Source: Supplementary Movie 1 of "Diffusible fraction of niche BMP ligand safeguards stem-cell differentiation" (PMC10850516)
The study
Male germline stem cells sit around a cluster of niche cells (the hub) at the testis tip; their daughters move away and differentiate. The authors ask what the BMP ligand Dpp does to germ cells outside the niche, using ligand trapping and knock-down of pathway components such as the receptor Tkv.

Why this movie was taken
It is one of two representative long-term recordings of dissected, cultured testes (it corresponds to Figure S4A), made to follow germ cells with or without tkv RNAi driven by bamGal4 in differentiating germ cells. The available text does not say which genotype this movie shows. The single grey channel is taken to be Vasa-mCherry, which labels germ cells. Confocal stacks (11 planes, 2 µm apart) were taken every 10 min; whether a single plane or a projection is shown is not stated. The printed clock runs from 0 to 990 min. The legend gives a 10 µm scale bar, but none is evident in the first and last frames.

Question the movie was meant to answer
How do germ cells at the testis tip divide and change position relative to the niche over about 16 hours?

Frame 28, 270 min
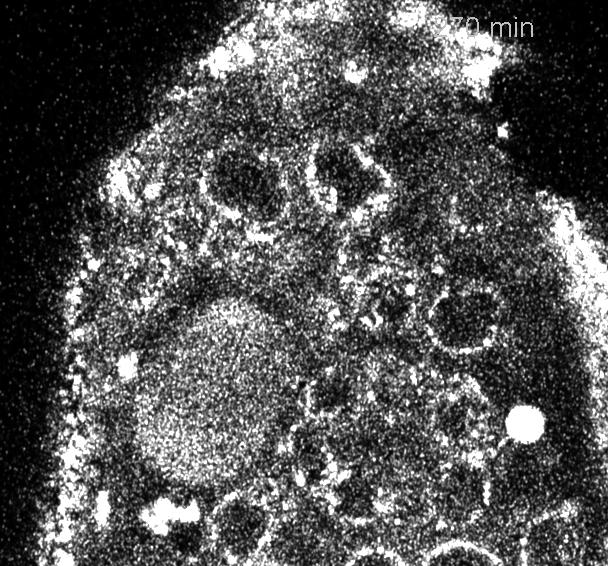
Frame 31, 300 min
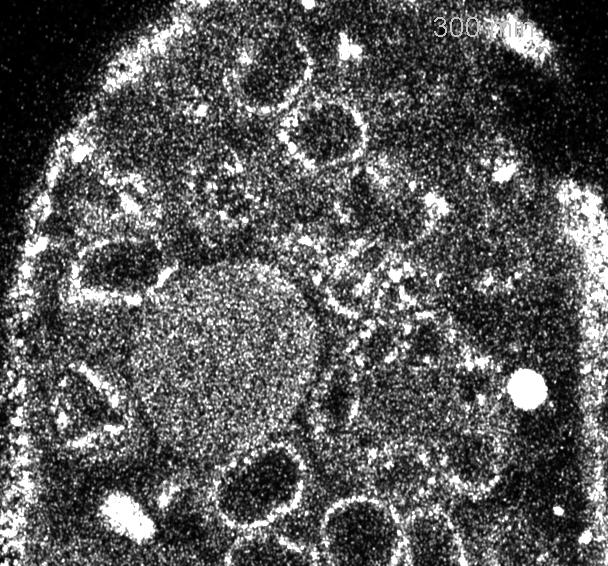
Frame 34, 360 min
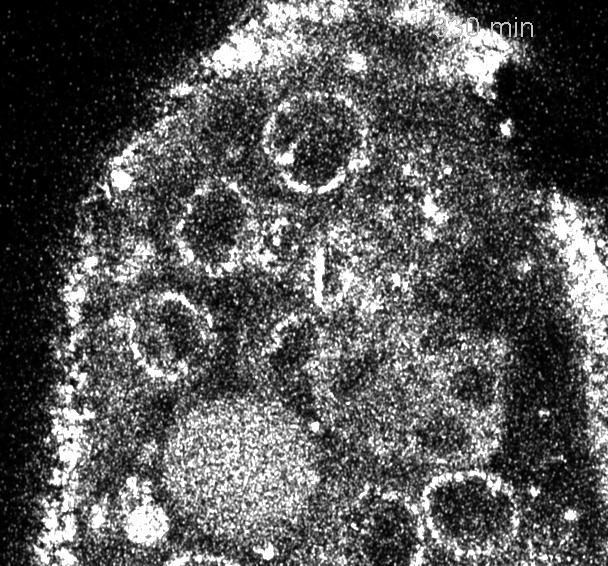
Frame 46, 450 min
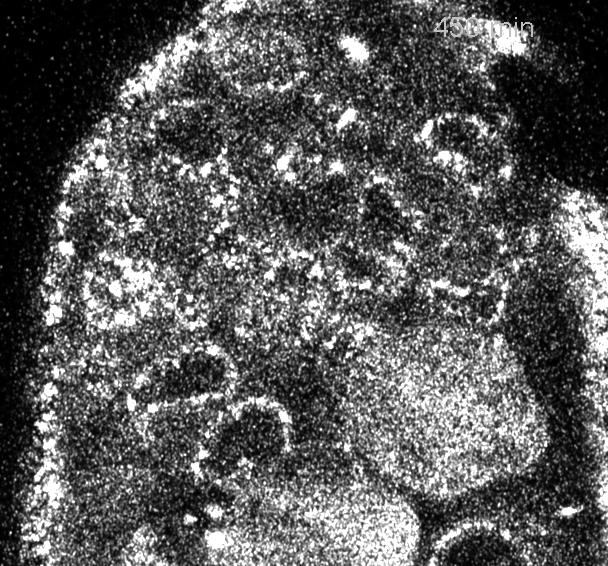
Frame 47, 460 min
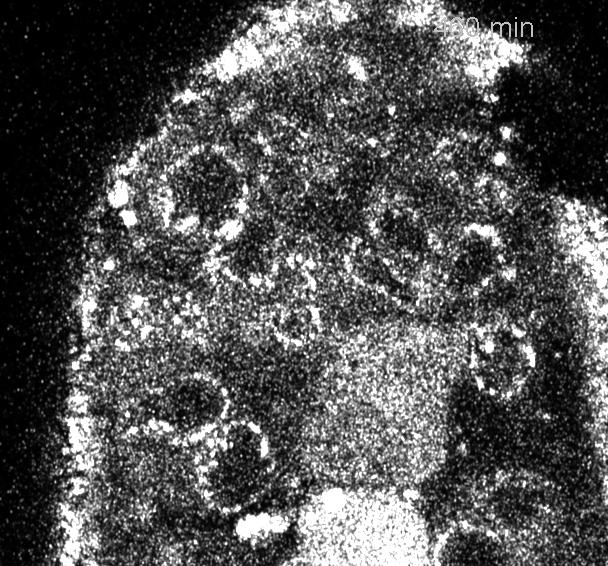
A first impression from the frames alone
A whole cyst loses its nuage before its nuclear outlines, then becomes one uniform Vasa-filled mass. Seen: small beaded nuclei surround a plain common centre at frames 29-31. By frames 32-34 the beads are sparse, while dark nuclei without rings sit in rising diffuse Vasa-mCherry. By frames 37-40 the nuclei are almost gone, and by frames 43-51 the body is evenly filled, first angular and then rounded. Established: spermatogonia of a cyst are linked and can die together. Inference: nuage may disassemble or release Vasa before nuclear integrity is lost, so release of perinuclear Vasa could be an early live sign of cyst commitment to death. The rise in diffuse signal may be more than nuage release can supply, which would also require condensation. A different cyst entering the section is the main alternative.

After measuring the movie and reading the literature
Dying germ cysts lose nuage before nuclei vanish
In two cultured fly testes, one group of linked germ cells in each (2 of 2 whose start was in view) lost the bright Vasa granules around its nuclei while the nuclei were still visible as dark holes, and then became a bright, filled mass.

The limits come first. The order claimed here rests on two cysts, one per movie, in one plane and one channel. No marker shows death, the nuclear envelope or lysosomes, so those parts are inferred.

Spermatogonia grow as cysts of linked cells, and such cysts often die as a unit. The reader noticed one in a Vasa-mCherry movie in which the granules round the nuclei (nuage) went first, the nuclei next, leaving a filled mass.

The order is in the pixels. At 270-300 min, beaded nuclei ring a plain centre. By 320 min rim brightness has dropped from 180-201 to about 152, no different from random points in the same cyst, while dark spots elsewhere in the testis keep rims of 169-185. The nuclei are then still clear holes, at 0.34-0.47 of the core brightness against a null of about 0.65 or more in the later filled body. When they vanish is less certain: by 350-360 min the measure barely separates them from random points. The section area then roughly halves.

Focus shifts around frames 32-34, so another cyst could have slid in. Against that, the frames between show true intermediates, and the second movie repeats the order more clearly: a cyst at its lower edge brightens, loses its beads by frame 18 while a dark nucleus persists, and fills by about frame 22. That movie is bam>tkv RNAi; the main movie does not look like the figure it is said to match, so genotype cannot be linked to the event.

One finding counts against a fixed timetable. Other, brighter bodies at the lower right of the main movie keep dark, ringless holes for at least 100 min. They lack rims too, but their start is unseen and the holes may not be nuclei.

The meaning is more ordinary than proposed. Fixed-tissue work already divides spermatogonial death into phases in which Vasa disappears while lamin and DNA stay distinct, and joint death of a cyst is established. In worms, granule proteins leave the nuclear rim before germ cell apoptosis. Vasa decline already coincides with acidification and engulfment comes earlier, so nuage loss is probably a step of execution, not a sign of commitment; these movies cannot test that. The glow need not exceed what nuage supplies: section signal shows no trend, though clipping makes this rough.

What remains new is small: antibody to Vasa fades in dying cysts, yet live mCherry spreads and brightens. An acid-tolerant tag, perhaps cut from Vasa, would explain it (inference). The searches found no paper following nuage live through this death. The source paper counts de-differentiation and leaves the bodies unmarked.

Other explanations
1. Another cyst or an already filled body enters the section. For: focus shifts, debris spot gone at frame 33, first body jumps at 34; bodies do enter filled elsewhere. Against: half-filled cytoplasm with ringless nuclei at 32-35 is a true intermediate, core rises stepwise, and movie 2 repeats it. The z-stack that would settle it is not available. About 12%.
2. Synchronous mitosis disperses nuage. Against: nuclei still exclude signal after bead loss, rings do not return, the body fills. About 3%.
3. Gain, display or bleaching artefact. Against: tissue and control dark spots flat. About 1%.
4. New synthesis or autofluorescence adds to the glow. Not required by the budget, not excluded in one channel. About 10% as a contributor.
5. Culture or phototoxic damage, not normal turnover, is the cause. Untested; the main testis is wrinkled and has several filled bodies. About 35%; the order would stand.

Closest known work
Nearest: PMC5223112 (opened, passages): four phases of spermatogonial death in fixed tissue; Vasa falls and disappears (phases 1-2) while LaminDm0 and DAPI stay distinct, then lamin goes (phase 3). Same order. Left as new: live view, the granular (nuage) pool seen to go, and Vasa-mCherry spreading and brightening where antibody staining fades.
PMC9205596 (opened, passages): live and fixed phagoptosis; weak Vasa with intact DNA at stage 1; DNA degraded over 2-4 h. Live markers there were LysoTracker, Hoechst and cyst-cell markers.
PMC5577909 (opened, passages): all spermatogonia of a cyst die together; nuclear structures disintegrate late.
PMC12716865 (opened, passages): review of cyst death by acidification.
PMC11166360 (opened, passages): dying germ cells are Vasa-negative holes in fixed tissue.
PMC6534287 (opened, passages): C. elegans PGL-1/PGL-3 leave the perinuclear region before germ cell apoptosis, by autophagy; different organism, and removed rather than filling the cell.

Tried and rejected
Whole-frame gain or saturation step at 31-34: none. Movie 2 right-edge body and upper-left bodies: enter filled, not counted. Main first body: filled at frame 1. Main lower-left glow, frames 76-90: too blurred to score. Main lower-right bright bodies: onset unseen and saturated; their long-lasting dark holes led me to drop a general 30-40 min interval and a general uniform end. Claim that diffuse signal exceeds what nuage could supply: not supported.

